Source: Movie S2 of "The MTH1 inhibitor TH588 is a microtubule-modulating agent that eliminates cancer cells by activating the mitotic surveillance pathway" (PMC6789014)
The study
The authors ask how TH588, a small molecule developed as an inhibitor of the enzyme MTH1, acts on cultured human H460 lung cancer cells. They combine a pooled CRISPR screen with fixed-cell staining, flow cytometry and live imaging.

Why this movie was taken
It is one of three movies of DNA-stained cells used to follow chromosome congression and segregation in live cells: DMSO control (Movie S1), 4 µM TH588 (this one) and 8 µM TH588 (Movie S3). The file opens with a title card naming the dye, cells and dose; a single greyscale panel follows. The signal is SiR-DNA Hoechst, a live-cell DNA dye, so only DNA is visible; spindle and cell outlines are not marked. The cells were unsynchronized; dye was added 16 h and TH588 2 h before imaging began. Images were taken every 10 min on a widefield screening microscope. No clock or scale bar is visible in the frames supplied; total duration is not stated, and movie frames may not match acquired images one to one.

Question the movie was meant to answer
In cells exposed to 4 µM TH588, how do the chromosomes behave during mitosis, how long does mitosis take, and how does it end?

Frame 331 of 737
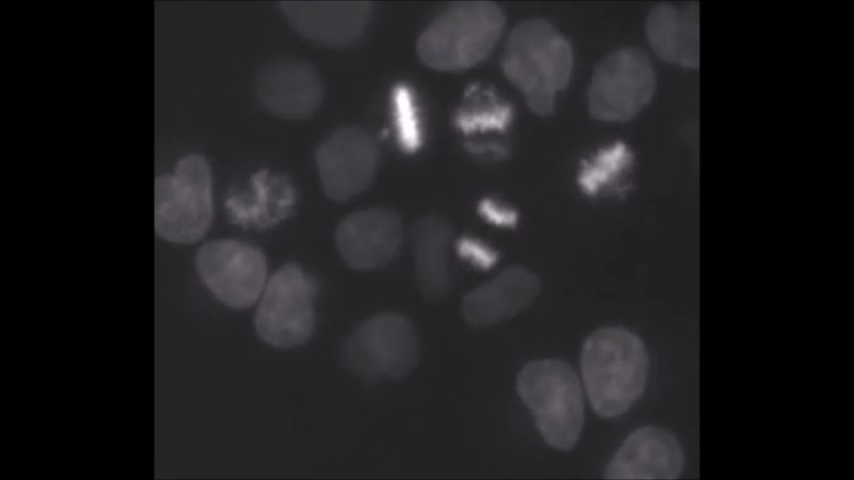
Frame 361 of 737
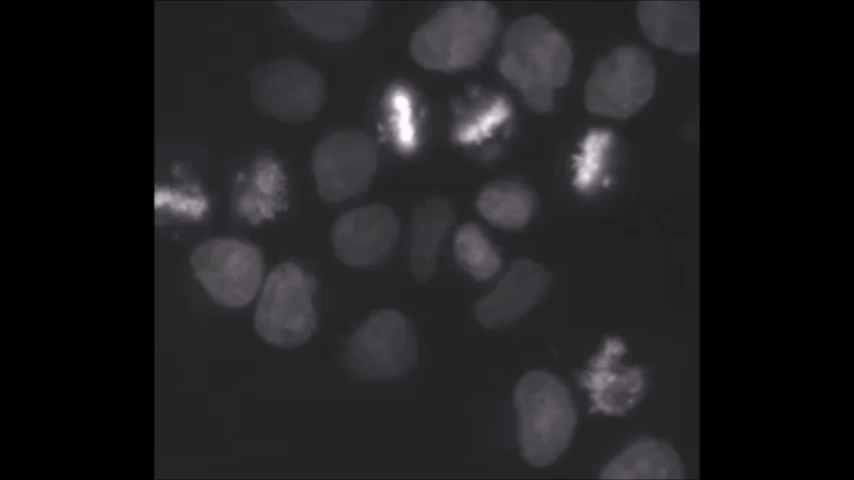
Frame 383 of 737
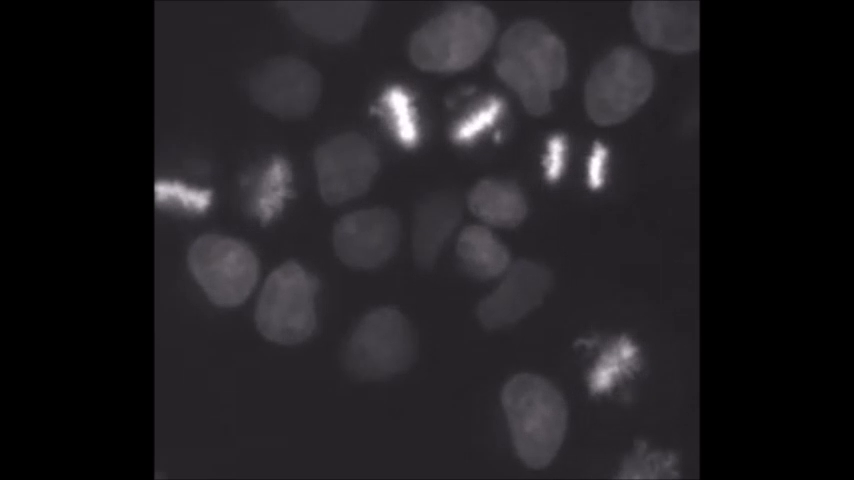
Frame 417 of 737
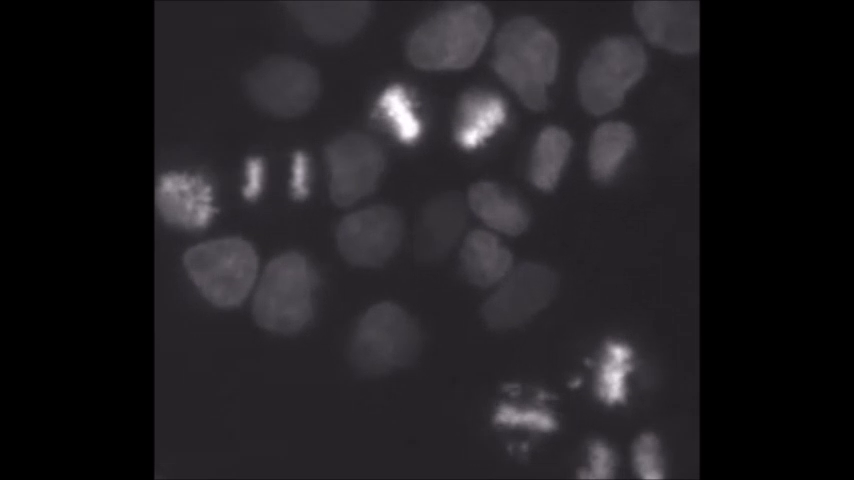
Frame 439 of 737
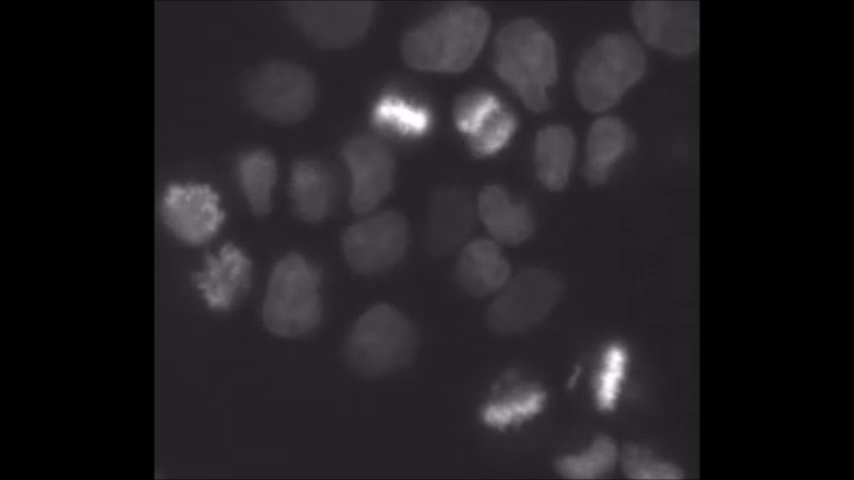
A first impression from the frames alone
Held spindles seem to reorient when an adjacent cell divides or rounds. Seen: several long-held plates change orientation in the same interval as a neighbour's mitotic event. The second cell's plate goes from horizontal to oblique between frames 335 and 356, just after the cell below it reaches anaphase (331). The field-edge plate becomes a rosette between 398 and 417, as its neighbour splits. The first cell's plate swings from steep to nearly flat between 417 and 455, as the second cell exits. The nearer distant plate tilts sharply between 481 and 502, as the dim cell above it enters mitosis. The farther distant plate tilts between 565 and 607, around its neighbour's anaphase. The top cell turns granular at 661, as the upper-corner cell divides. Established: spindle orientation responds to cortical cues, cell shape and adhesion through astral microtubules. Inference: a cell held in metaphase for hours may act as a sensor of its neighbours' forces, and changed astral dynamics may leave its spindle loosely anchored. The notes treated these turns one by one as viewing problems. With so many mitoses in the field, coincidence is a real alternative.

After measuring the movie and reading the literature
Stalled chromosome plates turn; neighbour cue not shown
Cancer cells stalled in division by the drug TH588 slowly swivel their chromosome plates, but in this movie four of six measured large turns began with no touching neighbour entering or finishing division at the time, so neighbours are not shown to be the cue.

Tests missing first: no movie here offers isolated held cells, a cortex marker or DMSO plates that last long enough, so the neighbour idea could be tested only by timing in the 4 µM movie, with a visual comparison at 8 µM.

Cells held in metaphase by TH588 do turn their chromosome plates. I reduced the file to 151 unique images, found negligible drift, tracked plate angles and listed neighbours' nuclear breakdown and anaphase by eye.

Of the six quoted examples, three are real in-plane turns and two follow the stated event: the second cell after frame 327 and the nearer distant plate after about 479. Both had already wobbled beforehand. The first cell turns 59 degrees, but 37 come before its neighbour's chromatids part. The field-edge plate opens before its neighbour divides, the farther plate holds still through its neighbour's anaphase, and the granular top cell is starting its own division.

Across five bar-shaped plates there were six large-turn episodes. Two of six began close in time to an event in an adjacent cell; four did not. None of ten adjacent plate-event pairs strictly passed 20 degrees within six images, though one sat at the threshold. Speed was 2.70 degrees per image after adjacent events and 2.27 otherwise (p = 0.25). The same test usually finds planted turns, although that check is generous.

One result goes against my reading. With the radius widened to 160 px, speed was higher after events (p = 0.033-0.046, uncorrected), and this came from anaphases (p = 0.039), not rounding (p = 0.62). Removing single plates moved p between 0.022 and 0.107. Many settings were tried, and the signal is absent at touching distance, so I treat it as weak but not as nothing.

At 8 µM one held plate turned about 60 degrees with no visible adjacent entry or exit. Dim mitoses lie farther off in that field. In the 4 µM movie the first cell turned nearly 50 degrees before any other visible mitosis, although early spindle alignment may explain much of that.

What is seen is turning. What causes it is untested. Weak spindle anchoring is inferred, and expected from print: TH588 removes most astral microtubules and may impair spindle positioning (PMC8657032). The source paper's checked text, Fig. 2 and Fig. S2 do not report rotation or neighbour effects. My conclusion covers these five plates and does not exclude a nudge in a minority of cells.

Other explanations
1. Neighbour force reorients held spindles (about 15 %). For: second cell after 327, nearer plate after 479; the 160-px excess. Against: no significant excess at 120 px, the touching range; the excess appears only when non-touching cells are added; nuclear breakdown (rounding) gives no excess (p = 0.35 at 120 px, 0.62 at 160 px); most of the first cell's turn precedes the stated event. A further timing: that turn does follow the left cell's anaphase (413), but that cell lies 120-160 px away.
2. Whole-cell rolling or focus change (likely contributor, not exclusive). For: plates become en-face discs in both drug movies. Against as sole cause: plates stay thin bars while turning (aspect 0.3-0.4).
3. Stage drift or splicing (under 2 %): median shift 0.2 px, maximum 2.6 px.
4. Plate shape change read as rotation: likely in the first cell after about frame 480, excluded from the main test.

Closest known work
Nearest, opened: PMC8657032 (TH588 and low-dose nocodazole in U2OS, HeLa, RPE-1). Same: the drug removes most astral microtubules and the authors say spindle positioning may be compromised (their Video S9). Different: other cell lines and, in the passages read, no neighbour analysis. Left as new here: only unpublished angle traces in H460, and a neighbour link that is not established.
PMC6028548 (opened): Kif18b loss in HeLa gives spindle rocking and rotation out of plane; similar motion, opposite astral change (longer).
PMC12193269 (opened): cortical force and shape sensing orient spindles in cultured cells; the passages read do not test neighbour mitosis.
PMC11165716 (abstract only): compressive stress reorients division in metaphase in fly epithelium.
PMC5603589 (abstract only): Palladin loss disturbs astral microtubules and orientation and prolongs metaphase.

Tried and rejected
- Several windows (0-5, 0-6, -2 to 6, 1-8 images), radii (90, 120, 160 px) and event types. Nothing at 90 or 120 px reached p < 0.05. At 160 px, five-plate test: p = 0.033, 0.046, 0.039 (anaphase), 0.115 (-2 to 6). Seven-track version: lowest p = 0.050.
- Seven-track version set aside because the first cell loses plate shape late.
- DMSO comparison: too brief. One plate turned 91 to 18 deg in four images right after congression beside a dividing cell, which speaks for a neighbour effect or normal early alignment; another stayed within 12-26 deg over frames 435-469.
- En-face 8 µM cells not used for angles.
- Events were scored by eye; dim out-of-focus mitoses may be missed.

